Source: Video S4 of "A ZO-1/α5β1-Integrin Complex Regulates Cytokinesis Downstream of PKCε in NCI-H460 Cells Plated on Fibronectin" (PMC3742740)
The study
The authors use NCI-H460 human non-small cell lung cancer cells plated on fibronectin. They silence or mutate the tight junction protein ZO-1, the fibronectin receptor subunit α5-integrin and the kinase PKCε, and examine cell division in fixed and live cells.

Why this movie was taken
It belongs to the part of the study that tests PKCε. The cells were treated with siRNA against PKCε (frame label "PKC-epsilon sil."); a separate movie, Video S5, shows cells given control siRNA. This is a single-panel greyscale transmitted-light time-lapse with no fluorescent marker, so only cell outlines and texture are visible. Cells were kept at 37°C and 5% CO2, and the methods indicate a 20× objective. The printed clock is h:min and runs from 00:00 to 00:22; the file has 12 frames, which fits about 2 min per frame, although the figure legend gives 1 frame per min for 30 min. No scale bar is shown.

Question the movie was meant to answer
How does a PKCε-silenced cell behave over the period of cell division, and what is its outcome within the time filmed?

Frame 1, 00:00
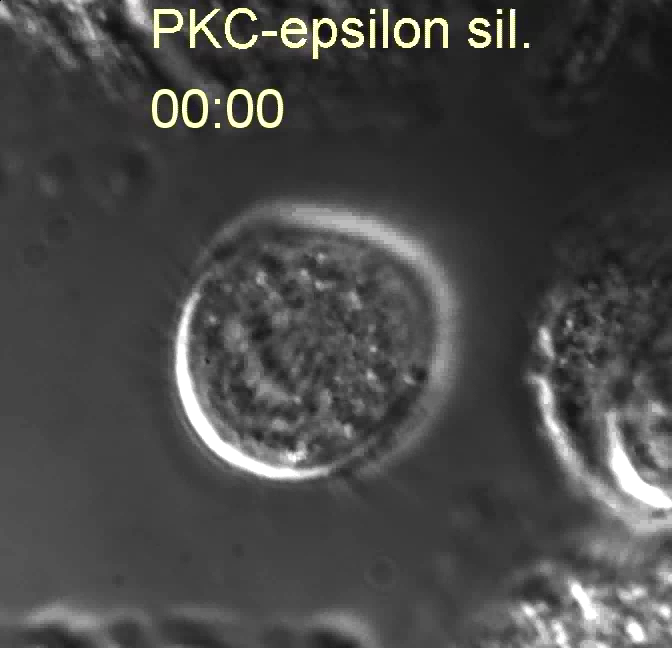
The central NCI-H460 cell has rounded up and is probably in mitosis. Its outline is nearly circular with a bright refractile rim, while neighbouring cells at the edges of the field look more irregular. Entering mitosis, adherent cells normally dismantle most focal adhesions, stiffen their actomyosin cortex and swell slightly, which gives the spindle room. They stay tethered to fibronectin by integrin-bearing retraction fibres, and the faint hair-like lines radiating from parts of this cell's margin are probably such fibres.

No nuclear envelope or nucleoli can be made out. Granules, probably vesicles and mitochondria, fill much of the cell around a finer-textured middle that could hold the spindle and chromosomes. Without a DNA marker I cannot tell prometaphase from metaphase, and rounding from weak adhesion or stress is not excluded. There is no furrow and no polar elongation.

Next, the cell would normally separate its chromatids, elongate, and constrict at the equator with a RhoA-driven actomyosin ring, then respread and abscise. In other cells, PKCε acts late in cytokinesis, promoting RhoA inactivation and abscission, and it also regulates integrin recycling. The experiment asks whether a cell depleted of PKCε can still carry out this sequence; silencing itself cannot be verified from this image.

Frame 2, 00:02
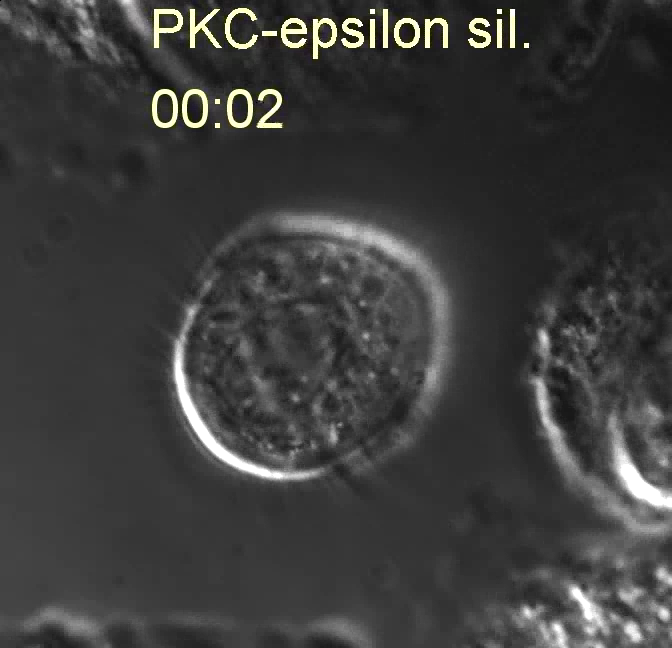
The cell stays rounded and has not begun to divide, but its cytoplasm is being reshuffled within two minutes. Individual granules have changed position, and a smoother, granule-poor area now stands out near the middle, bordered by short linear textures. A mitotic spindle normally excludes mitochondria and larger vesicles, so this area probably marks the spindle and chromosomes. It strengthens the mitotic reading without showing whether the chromosomes are aligned or separating. A small focus shift could also make it clearer.

The cortex still holds a nearly circular shape. The outline is slightly smaller along its upper side, which could be mild cortical tension or the same focus change, and there is no paired indentation at an equator and no elongation along an axis. Fine fibres still radiate from the cell's margin, consistent with retraction fibres holding it to fibronectin. Nothing here yet separates a PKCε-depleted cell from a normal one before anaphase.

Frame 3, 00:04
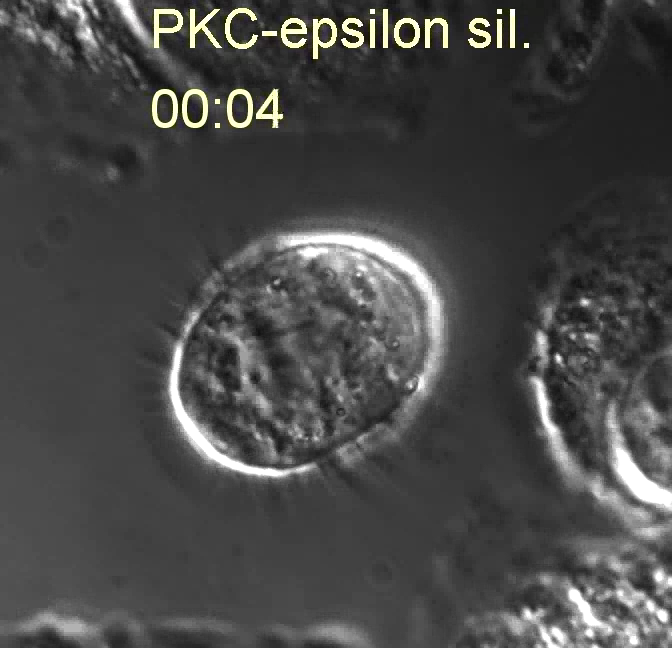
The cell has left its round metaphase-like shape and is probably entering anaphase. It is now an oval, mainly because two opposite flanks have flattened inward while the ends have hardly moved. At anaphase onset, spindle signals normally raise RhoA and myosin activity at the equator and relax the polar cortex, so broad flattening of the flanks comes before a furrow. No sharp notch is visible yet.

Inside, the smooth central area has given way to bands running across the long axis. These could be separating chromatid masses with spindle between them, but sharper focus also contributes and no DNA marker confirms it.

Retraction fibres are clearest along the flattened flanks, so the cell still appears tethered there. In other cells, spindles usually align with the main fibre axis; here the long axis runs roughly across the most obvious ones, which may be chance. PKCε depletion has evidently not blocked this shape change.

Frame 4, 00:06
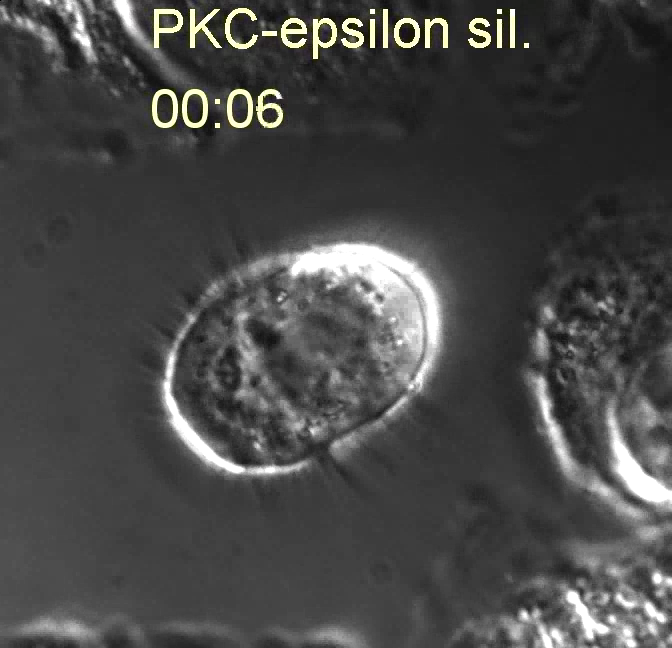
The cell is going further into its anaphase-like shape change: the flanks are drawing closer together while the ends move little, so the oval is narrower and relatively longer. This continued change in the same direction strengthens the earlier reading of equatorial contraction, probably by RhoA-activated myosin II. One flank now has a slight kink near mid-length, beside a dark bundle of retraction fibres. It could be the start of a furrow or just a point where the membrane is held by the fibres; the opposite flank has no matching notch.

One pole now has a clearer granule-poor zone beneath a brighter edge, perhaps cytoplasm pushed into a softer polar cortex, although increased height or focus could also brighten it. A smooth area beside the pale band may be spindle midzone, but chromatid separation remains unproven.

The PKCε-silenced cell can therefore narrow along one axis; whether it can complete a furrow is still open.

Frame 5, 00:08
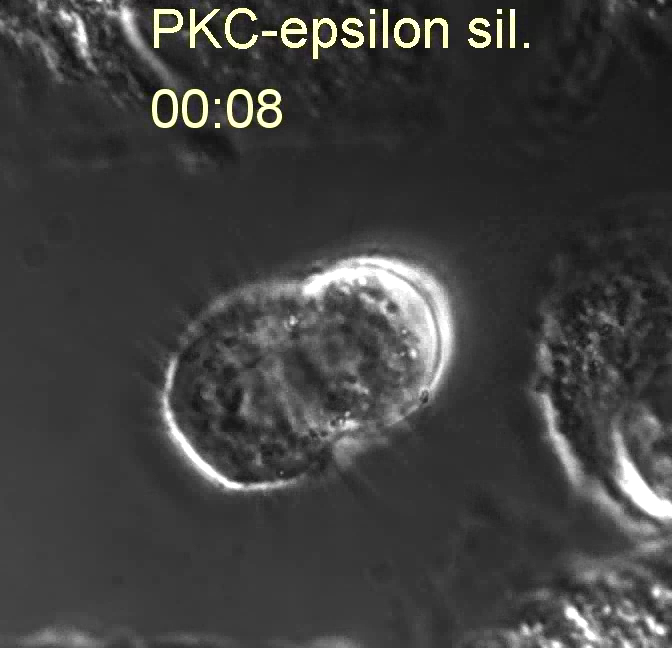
The cell has now begun cytokinesis: both flanks indent near mid-length, giving it a two-lobed outline. The kink beside the retraction-fibre bundle has deepened, and a matching notch has appeared on the opposite flank, so that kink was probably the start of a furrow rather than just a tether point. A contractile ring of actin and myosin II, activated by RhoA under spindle control, is the likely cause. The furrow follows the first flattening by about 4 min, a normal pace for cultured human cells.

One pole has moved outward a little and become more domed while the other has held its place, so elongation is lopsided, perhaps because the second pole adheres better. Pale, thin material outside the furrow near the fibres is probably membrane still attached to the substrate. Bands between the notches fit a spindle midzone, but chromosomes remain unresolved.

PKCε silencing therefore has not prevented furrow initiation here. The connection is still wide, so completion is untested.

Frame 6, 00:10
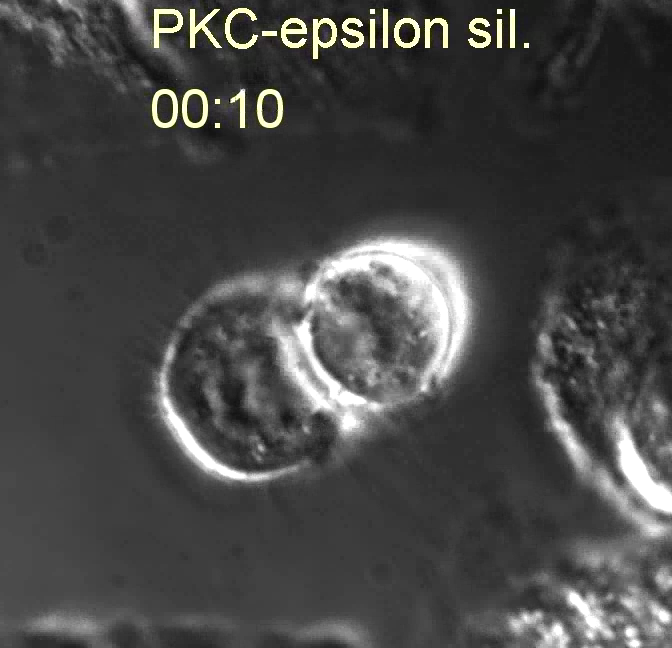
The cell has carried its furrow across most or all of its visible width in about 2 min, and two rounded daughters now face each other. Bright curved edges lie where cytoplasm was continuous, so the actomyosin ring has probably constricted most of the way, leaving a narrow bridge. That bridge is not resolved; it may be hidden between or beneath the lobes.

Each daughter now contains dark bands roughly parallel to the cleavage plane and set back from it. These are probably segregated chromatid masses, which strengthens the anaphase reading, though without a DNA marker.

The daughter at the domed pole looks smaller and more refractile, probably because it stands taller and is less spread, so unequal volume cannot be inferred. A small dark bulge on its sister beside the furrow may be a bleb, as pressure rises during constriction.

PKCε silencing has not stopped ingression here. Abscission normally comes much later, and the furrow could still regress.

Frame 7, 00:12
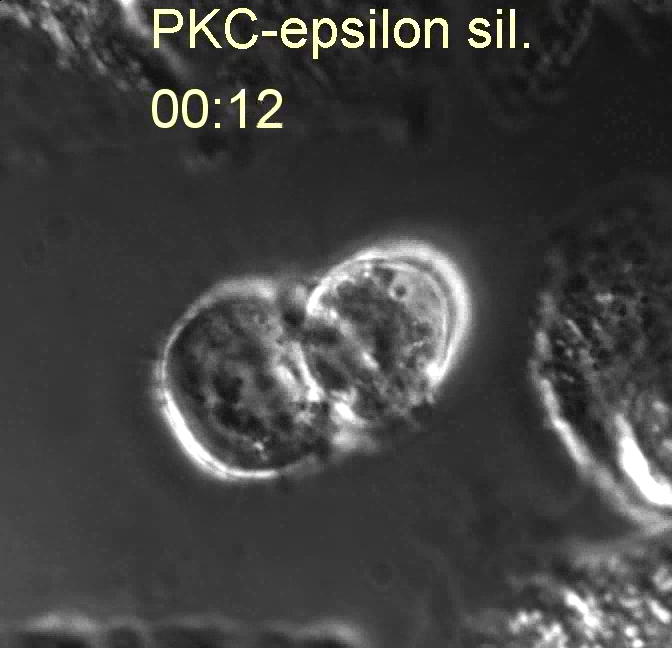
The furrow appears to be opening again soon after its rapid ingression. The continuous bright cleft that separated the daughters at 00:10 has broken into short pieces, and darker, textured cytoplasm of the smaller daughter now reaches toward its sister through the gap. Neighbouring cells are about as sharp as before, so focus alone is an unlikely cause, though overlapping lobes could hide part of the cleft. In the companion control-siRNA cell, the cleft crossed the cell about 2 min after the first clear notch and the daughters then stayed visibly separate, so this break-up is not what that control cell did.

The smaller daughter has also lost its nearly closed, spherical outline. Its lower flank beside the furrow is uneven with small dark bumps, and dark bulges sit at both notches. These are probably blebs, which form where the cortex is weak for the pressure inside.

Both notches persist and the poles remain as far apart as at 00:10, so the division has not been undone. Relaxation of the ring, or loss of its anchorage to membrane or substrate, would both fit. In other cells PKCε acts later, at the midbody, where it helps remove active RhoA (PMC11853137); if silencing caused this loosening, it would point to an earlier role.

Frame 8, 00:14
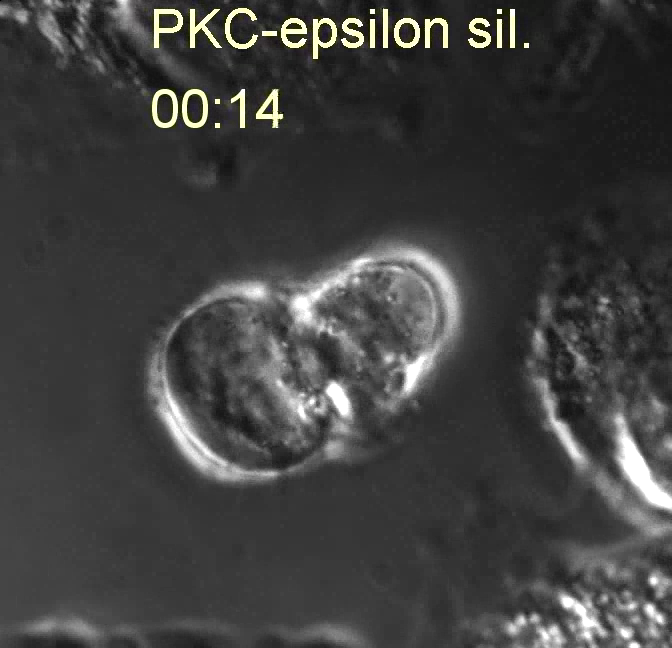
The two lobes now look joined by a broader band of cytoplasm, so the furrow has probably loosened further rather than closed. The visible cleft edge is now a thick bar by one notch, less than a third as long as the cleft seen at 00:10, and granular cytoplasm runs from lobe to lobe across the rest. The opposite notch has become a shallow angle, its dark bulge replaced by a bright spot, which fits a retracted bleb.

The smaller lobe has narrowed by about 13% in two minutes, mainly where its uneven lower flank has drawn in, and its domed pole has pulled back a little. The larger lobe has not measurably expanded, so there is no sign that it received the cytoplasm; the smaller lobe may instead have contracted, tilted or become taller. A rise in cortical tension there while the ring is weak is one possible cause.

In other cells, such imbalance follows when the ring or its anchorage is unstable. That would be compatible with a PKCε defect, but normal late cytokinesis can also show brief shape oscillations. Both notches persist, so full regression is not shown.

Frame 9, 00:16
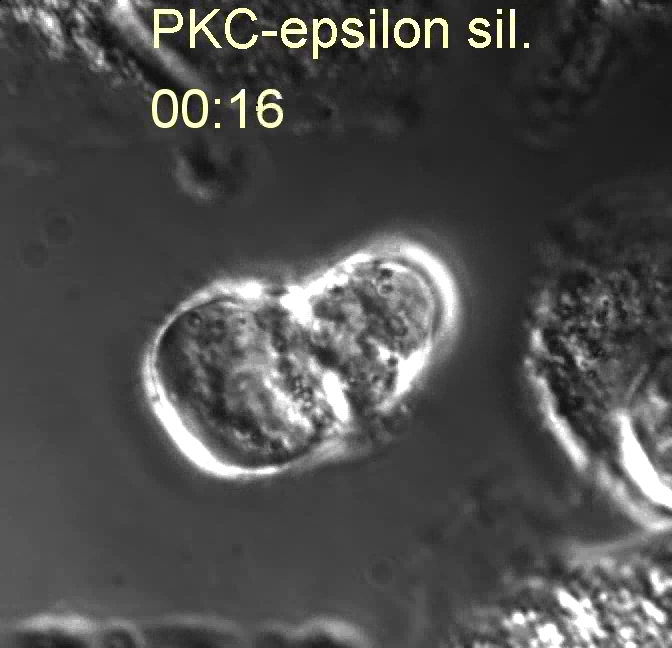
The cell remains a two-lobed body with a one-sided cleft, but the furrow has stopped loosening and may be starting to deepen again. Granular cytoplasm still appears to run from lobe to lobe, so the cytoplasm is probably still shared. The bright cleft bar by one notch persists and has lengthened by roughly a third, although the contrast of the whole image is also higher. The membrane fold is therefore held there while the opposite notch stays a shallow angle, so the ring may be anchored or contracting unevenly around its circumference.

The larger lobe's far edge has crept outward a little and become less circular, while the smaller lobe keeps the narrower width it reached at 00:14. Slight cortical relaxation or flattening of the larger lobe would fit this.

Small round vesicles look sharper in both lobes, largely from higher contrast. In the companion control-siRNA cell, two round daughters were clearly separated by a full-width cleft at a comparable time, about eight minutes after the first notches. This cell's one-sided cleft therefore fits a late furrow defect, without proving that PKCε loss caused it.

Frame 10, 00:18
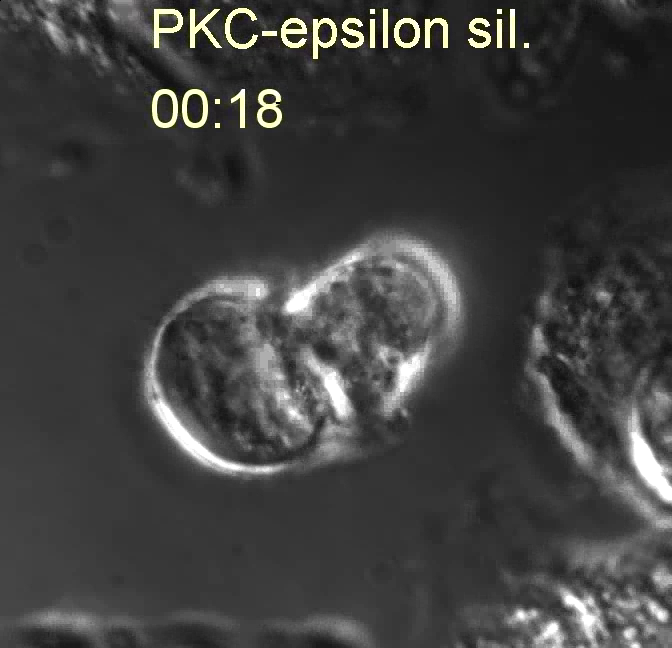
The cell has regained part of its furrow: the cleft edge now reaches farther from one notch toward the other, so the ring has probably not collapsed. The bright edge is about 1.7 times as long as at 00:14, though only about half as long as the cleft seen at 00:10. The opposite notch is a little sharper, with a short break in the bright rim where the lobes meet, and the larger lobe has a rounder margin beside the cleft. Renewed actomyosin tension could explain all three, though lower contrast and a small focus change may contribute.

Textured cytoplasm still lies between the cleft's inner end and the opposite notch, so closure is not shown; the lobes could be connected there or simply overlap. Small dark bumps persist on the smaller lobe beside the furrow, probably blebs.

A furrow that loosened and then partly recovered, from one side, fits better than steady regression. Neither daughter has visibly respread eight minutes after the deep cleft, but that is uninformative: the companion control daughters were also still compact at least as long after their cleft formed.

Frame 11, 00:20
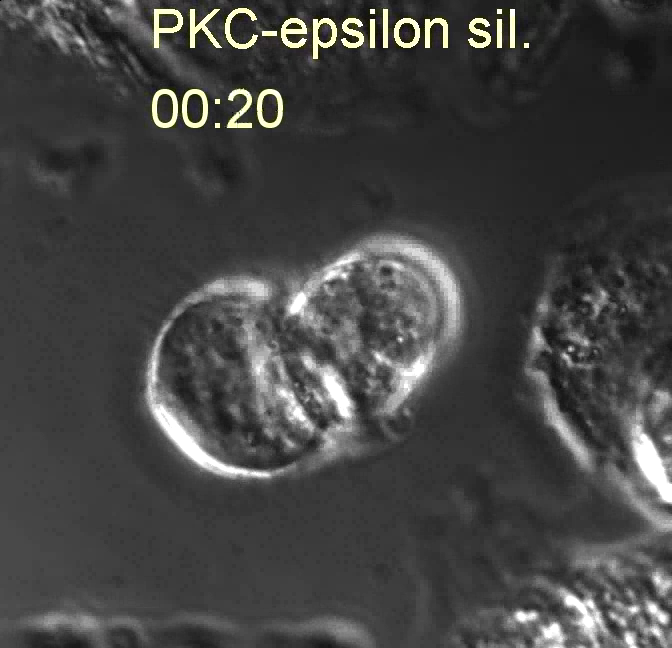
The cell has held its two-lobed shape with almost no further progress: the furrow has neither closed nor regressed over these two minutes. The bright cleft edge is about the same length as at 00:18 and the opposite notch no deeper, so the partial re-ingression seen then has not been carried further.

A strip of granular cytoplasm beside the cleft edge, running parallel to it, is now clearer. It could be a shared cytoplasmic connection or part of one lobe overlapping the other, and the sharper focus that also brings out vesicles in both lobes does not settle which.

The dark bump on the smaller lobe beside the furrow now appears as a small rounded protrusion with a thin rim, which supports a bleb and suggests that the cortex there is locally weak or under pressure. Neither lobe has visibly respread. A cleft still only about half as long as it was ten minutes earlier is compatible with impaired late cytokinesis after PKCε silencing, but a slow normal division remains possible.

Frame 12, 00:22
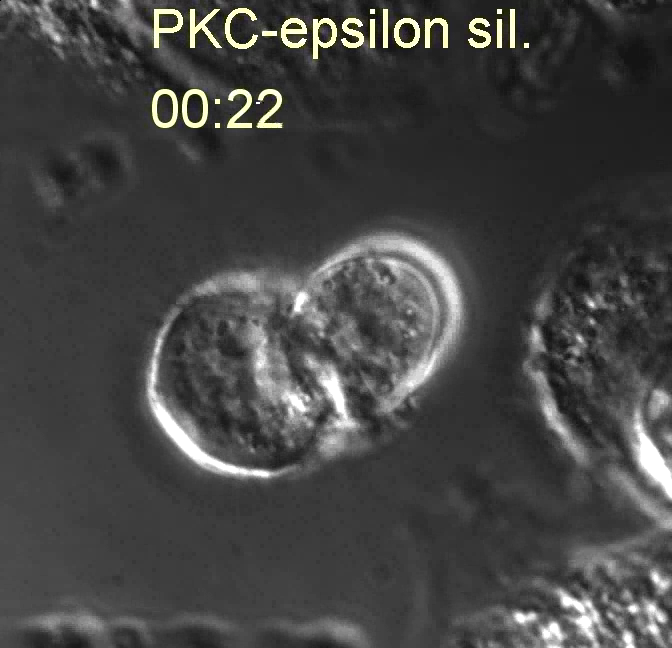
The cell ends the movie as two lobes that still appear joined: it began cytokinesis but did not visibly complete it. The bright cleft edge still reaches only part way across and is slightly thinner, while the opposite notch is a little shallower, with a faint rim now spanning the former gap. The ring has therefore probably gained nothing in this interval, though softer focus could explain that small change. Granular cytoplasm still lies between the lobes, but overlap could hide a narrow bridge.

The smaller lobe has widened by about 8% and its margin is smoother and rounder, recovering part of the width it lost around 00:14. The rounded protrusion beside it has shrunk to small dark bumps, as expected if a bleb retracted when cortical actin reassembled. Together these suggest a more even cortex on that lobe, or that it has tilted or flattened slightly.

The PKCε-depleted cell could thus start a furrow and cut deeply, but the cleft then opened, partly recovered from one side and has stayed about half its earlier length. This fits faulty late furrow control, perhaps of RhoA or of integrin-based anchorage. Missing abscission proves little, since it normally takes longer; later completion or regression was not filmed, and one cell cannot establish cause.

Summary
The NCI-H460 cell, labelled as PKCε-silenced, changed from a rounded, probably mitotic cell (00:00–00:02) into two lobes that stayed joined or overlapping. In dividing cells, the spindle directs RhoA to the equator, where actin and myosin II form a contractile ring, while retraction fibres hold the cell to fibronectin. Flattening of the flanks at 00:04–00:06 fits anaphase, and fibres were plain around the margin. Paired notches at 00:08 marked furrow onset, and by 00:10 the poles had moved apart and a continuous cleft separated the lobes. At 00:12 that cleft broke up and small bumps, probably blebs, were plain beside it. By 00:14 the visible cleft was less than a third of its 00:10 length, and the smaller lobe had narrowed by about 13%. The cleft then lengthened again from one side, reaching about half its earlier length by 00:18, and held there to 00:22 while the smaller lobe partly regained its width. So the furrow ingressed, loosened, partly recovered and stalled. Uneven ring tension or anchorage could explain this, but overlap and focus changes obscure the true width of the connection. Chromosomes, RhoA, myosin and PKCε were not labelled.

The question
The movie answers this partly. The cell rounded, narrowed, started a furrow and cut deeply (00:00, 00:06, 00:08, 00:10), at a pace like that of the companion control-siRNA cell, so these early steps were possible under the silencing treatment. The difference came next: the control's cleft crossed the cell about 2 min after its first clear notch, and its round daughters stayed visibly separate until that movie ended, whereas this cell's cleft broke up at 00:12 and had only partly re-formed by 00:22. Its outcome is two unspread lobes without visible separation. That is compatible with impaired late cytokinesis, but failure is not shown: the furrow did not fully regress, a narrow bridge could be hidden, and abscission normally takes longer than the 12 min filmed after 00:10 (about an hour in HeLa cells, PMC9730121). Unspread lobes are not diagnostic, because the control daughters also stayed compact well after their cleft formed. One cell per condition and unverified knockdown cannot establish a PKCε effect.

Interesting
1. The furrow first appeared as a kink on one flank, beside a dark retraction-fibre bundle (00:06), and the cleft edge later persisted and regrew on that side (00:14–00:22). Adhesion may locally bias or anchor the ring; in HeLa cells, strong adhesion to fibronectin reduces ingression from the substrate side (PMC4949487). I am moderately sure of the asymmetry, but not of its cause. Laser-cutting the fibres or using fibronectin micropatterns, with labelled myosin II and α5-integrin, would test this.

2. The cleft opened within about 2 min of looking complete (00:10–00:12), as bumps, probably blebs, became plain beside it. PKCε is known to help clear active RhoA from the midbody before abscission (PMC11853137), so loosening this early, if the knockdown caused it, would suggest an additional role, perhaps in anchoring the ring. I am moderately sure of the opening and less sure of the cause. Imaging membrane, F-actin and active RhoA in control and silenced cells would test this.

3. The smaller lobe narrowed at 00:14 and widened again by 00:22, while the larger lobe did not expand when its sister shrank. Contraction, tilting or a change in height could explain this; I have low confidence in cytoplasmic flow between the lobes. Three-dimensional volume imaging and photobleaching of cytosolic GFP in one lobe would measure size and continuity.

